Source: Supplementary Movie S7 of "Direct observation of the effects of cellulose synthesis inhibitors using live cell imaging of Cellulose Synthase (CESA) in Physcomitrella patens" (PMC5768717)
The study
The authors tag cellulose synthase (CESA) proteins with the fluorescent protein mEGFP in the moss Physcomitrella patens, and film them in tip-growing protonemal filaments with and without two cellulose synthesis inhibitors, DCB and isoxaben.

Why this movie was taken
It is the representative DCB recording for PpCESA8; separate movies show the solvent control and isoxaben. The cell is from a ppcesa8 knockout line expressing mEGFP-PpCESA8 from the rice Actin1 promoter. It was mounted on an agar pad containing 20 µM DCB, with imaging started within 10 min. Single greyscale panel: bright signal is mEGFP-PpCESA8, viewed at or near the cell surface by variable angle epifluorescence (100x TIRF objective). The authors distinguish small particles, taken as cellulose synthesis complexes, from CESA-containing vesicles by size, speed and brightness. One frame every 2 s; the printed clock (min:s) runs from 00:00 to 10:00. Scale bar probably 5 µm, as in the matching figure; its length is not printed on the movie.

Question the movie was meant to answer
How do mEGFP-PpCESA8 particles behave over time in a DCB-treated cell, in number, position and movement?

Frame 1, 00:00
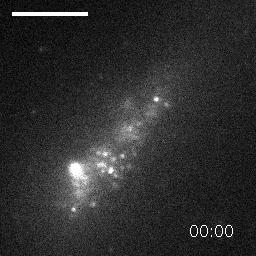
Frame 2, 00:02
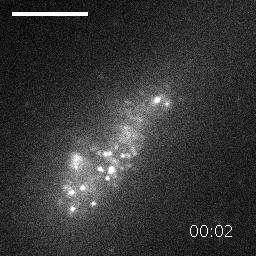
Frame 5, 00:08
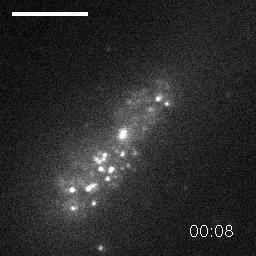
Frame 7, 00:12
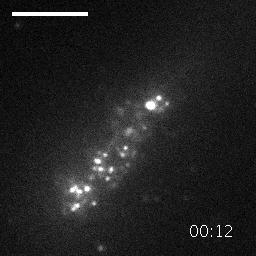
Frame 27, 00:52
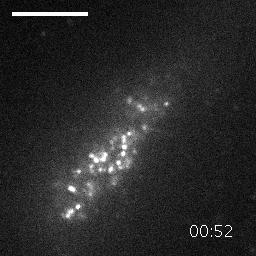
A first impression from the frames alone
A dim distal site is occupied for most of the movie, emptied briefly, and then occupied again. The fainter member of the first distal pair lies at nearly the same place at 00:00, 00:52, 01:24, 02:48, 04:16, 05:34 and 06:00. At 06:20 two spots flank the site instead, and by about 07:12 a spot is back within about 0.1 µm of it and is still visible at 09:42. A faint companion is visible by 02:48 and recurs until 09:42, with both shifting only about 0.2 µm (if the bar is 5 µm). The site stays visible although it is dim, while several brighter cluster particles fade. This weakens simple uniform bleaching as the explanation for cluster loss, unless the site is replenished. Inference: this may be a fixed membrane or wall site that captures PpCESA8 repeatedly, or one complex with brief neighbours.

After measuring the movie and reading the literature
Dim spot never leaves; it only looked emptied
A faint cellulose-synthase spot at one end of the labelled area in a drug-treated moss cell stays put for the whole ten minutes, and its apparent disappearance at 6:20 comes from brighter spots sitting close beside it, so nothing shows a special site being emptied and refilled.

The first reader saw a dim spot at the distal margin that seemed present, emptied at 06:20 and refilled by 07:12, and suggested a fixed site that captures cellulose synthase repeatedly. The spot and its companion are real. The emptying is not.

The dim particle gives a detectable peak on its own slow track in 98.7% of 301 frames, with four gaps of one frame each, none at 06:20. None of 400 random starts given the same kind of tracker did as well. The detector does report vacancy where it exists, at three nearby places before a particle arrives or after one leaves. At 06:20 the particle lies between a brighter one that had settled nearby some seconds before and a bright blob that is close for one frame. Free peak detection still separates all three, and finds the dim particle in 16 of 16 frames around that time. In a still picture the brighter two hide it.

The companion is patchy in frames 56-66 and then stays to the end. An erratic approach followed by a static spot resembles CESA delivery in Arabidopsis; delivery here is untested.

Both drift slowly, about 30 and 42 nm/min if the bar is 5 µm. This is ordinary in this movie: 31 of 31 tracks lasting at least 4 min were slower than 100 nm/min, against 3 of 27 in the one control opened; the CESA5-DCB and CESA8-isoxaben movies gave 80 of 81 and 12 of 12. The paper plots the same slowing (Figs 4d and 5d). The dim spot is the most continuous of 31 particles present at the start, but 6 of 31 reach 95%.

Measurements that limit this reading: the control also holds particles for over 4 min, and a few are slow, so persistence alone is not a DCB effect. The spot's brightness falls, partly recovers and falls again, so exchange within one unresolved spot is possible. Each movie is one cell, and the display is rescaled frame by frame.

For that reason the bleaching argument does not hold firmly. Some cluster particles fade while others persist, but uneven bleaching, differing copy number, internalisation or focus would each do that. Photobleaching the spot would be needed and cannot be done here.

Conclusion: one slow persistent particle (about 90%), not a reused capture site (about 2%); the slow behaviour is already the paper's main result.

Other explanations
1. Fixed site repeatedly reoccupied (reader): about 2%. No vacancy longer than one frame, A present throughout 06:20, and the site drifts 0.24 µm. The one-frame misses look like noise or nearby bright objects.
2. Molecules exchanged or added within one unresolved spot: about 10%, compatible with the best explanation. For: A's normalised amplitude rises from 73 (frames 141-160) to 128 (161-180) while B falls slightly within its noise. Against: passing vesicles, focus and per-frame rescaling can do this. Needs photobleaching and raw data; cannot be run here.
3. Camera defect: below 1%; A moves 3.8 px, B 4.5 px, and B is absent before about frame 56.
4. Sample drift for part of the shift: about 30%. A and B move in partly different directions and long tracks shift unequally, so it is not all rigid drift.
5. Bleaching as the cause of cluster loss: not decided. Several cluster particles fade to noise at different times while A, B and others persist. Uneven bleaching, copy number, internalisation or focus would each suffice, so A's persistence neither requires replenishment nor excludes bleaching.

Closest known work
Nearest: PMC5768717 (opened), the source: same slow particles under DCB, measured as pooled velocity. Left as new: only the persistence trace of one particle, a routine detail. PMC5678151 (opened, passages): DCB slows CESA particles about 50% in Brachypodium and 35% in Arabidopsis, and some untreated particles look stationary; no site analysis. PMC8745698 (opened, passages): CESA delivery vesicles move erratically, stay static 60-90 s, then move off; B's patchy start followed by a fixed spot resembles the first two steps, but B stays slow for almost 8 min. PMC11641006 (opened, word search for DCB, lifetime, immobile, mEGFP and stationary found nothing).

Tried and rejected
Vacancy at 06:20: rejected, A separately resolved in 16 of 16 frames 185-200 (bounded fits in a check agree but are constrained to within 1.5 px of the track, so are not independent). Chance occupancy: 0 of 400 fixed-drift sites and 0 of 400 adaptively tracked sites. Can the method see emptiness? Yes: site C 3% before frame 130 and 93% after 140; bright partner's site 81% in frames 1-16 and 7% in 20-130; B 1.8% in 1-55. Repeated frames: none. Claim that long persistence itself is due to DCB: dropped, since the control also has long tracks. Raw brightness comparison: dropped because of rescaling.

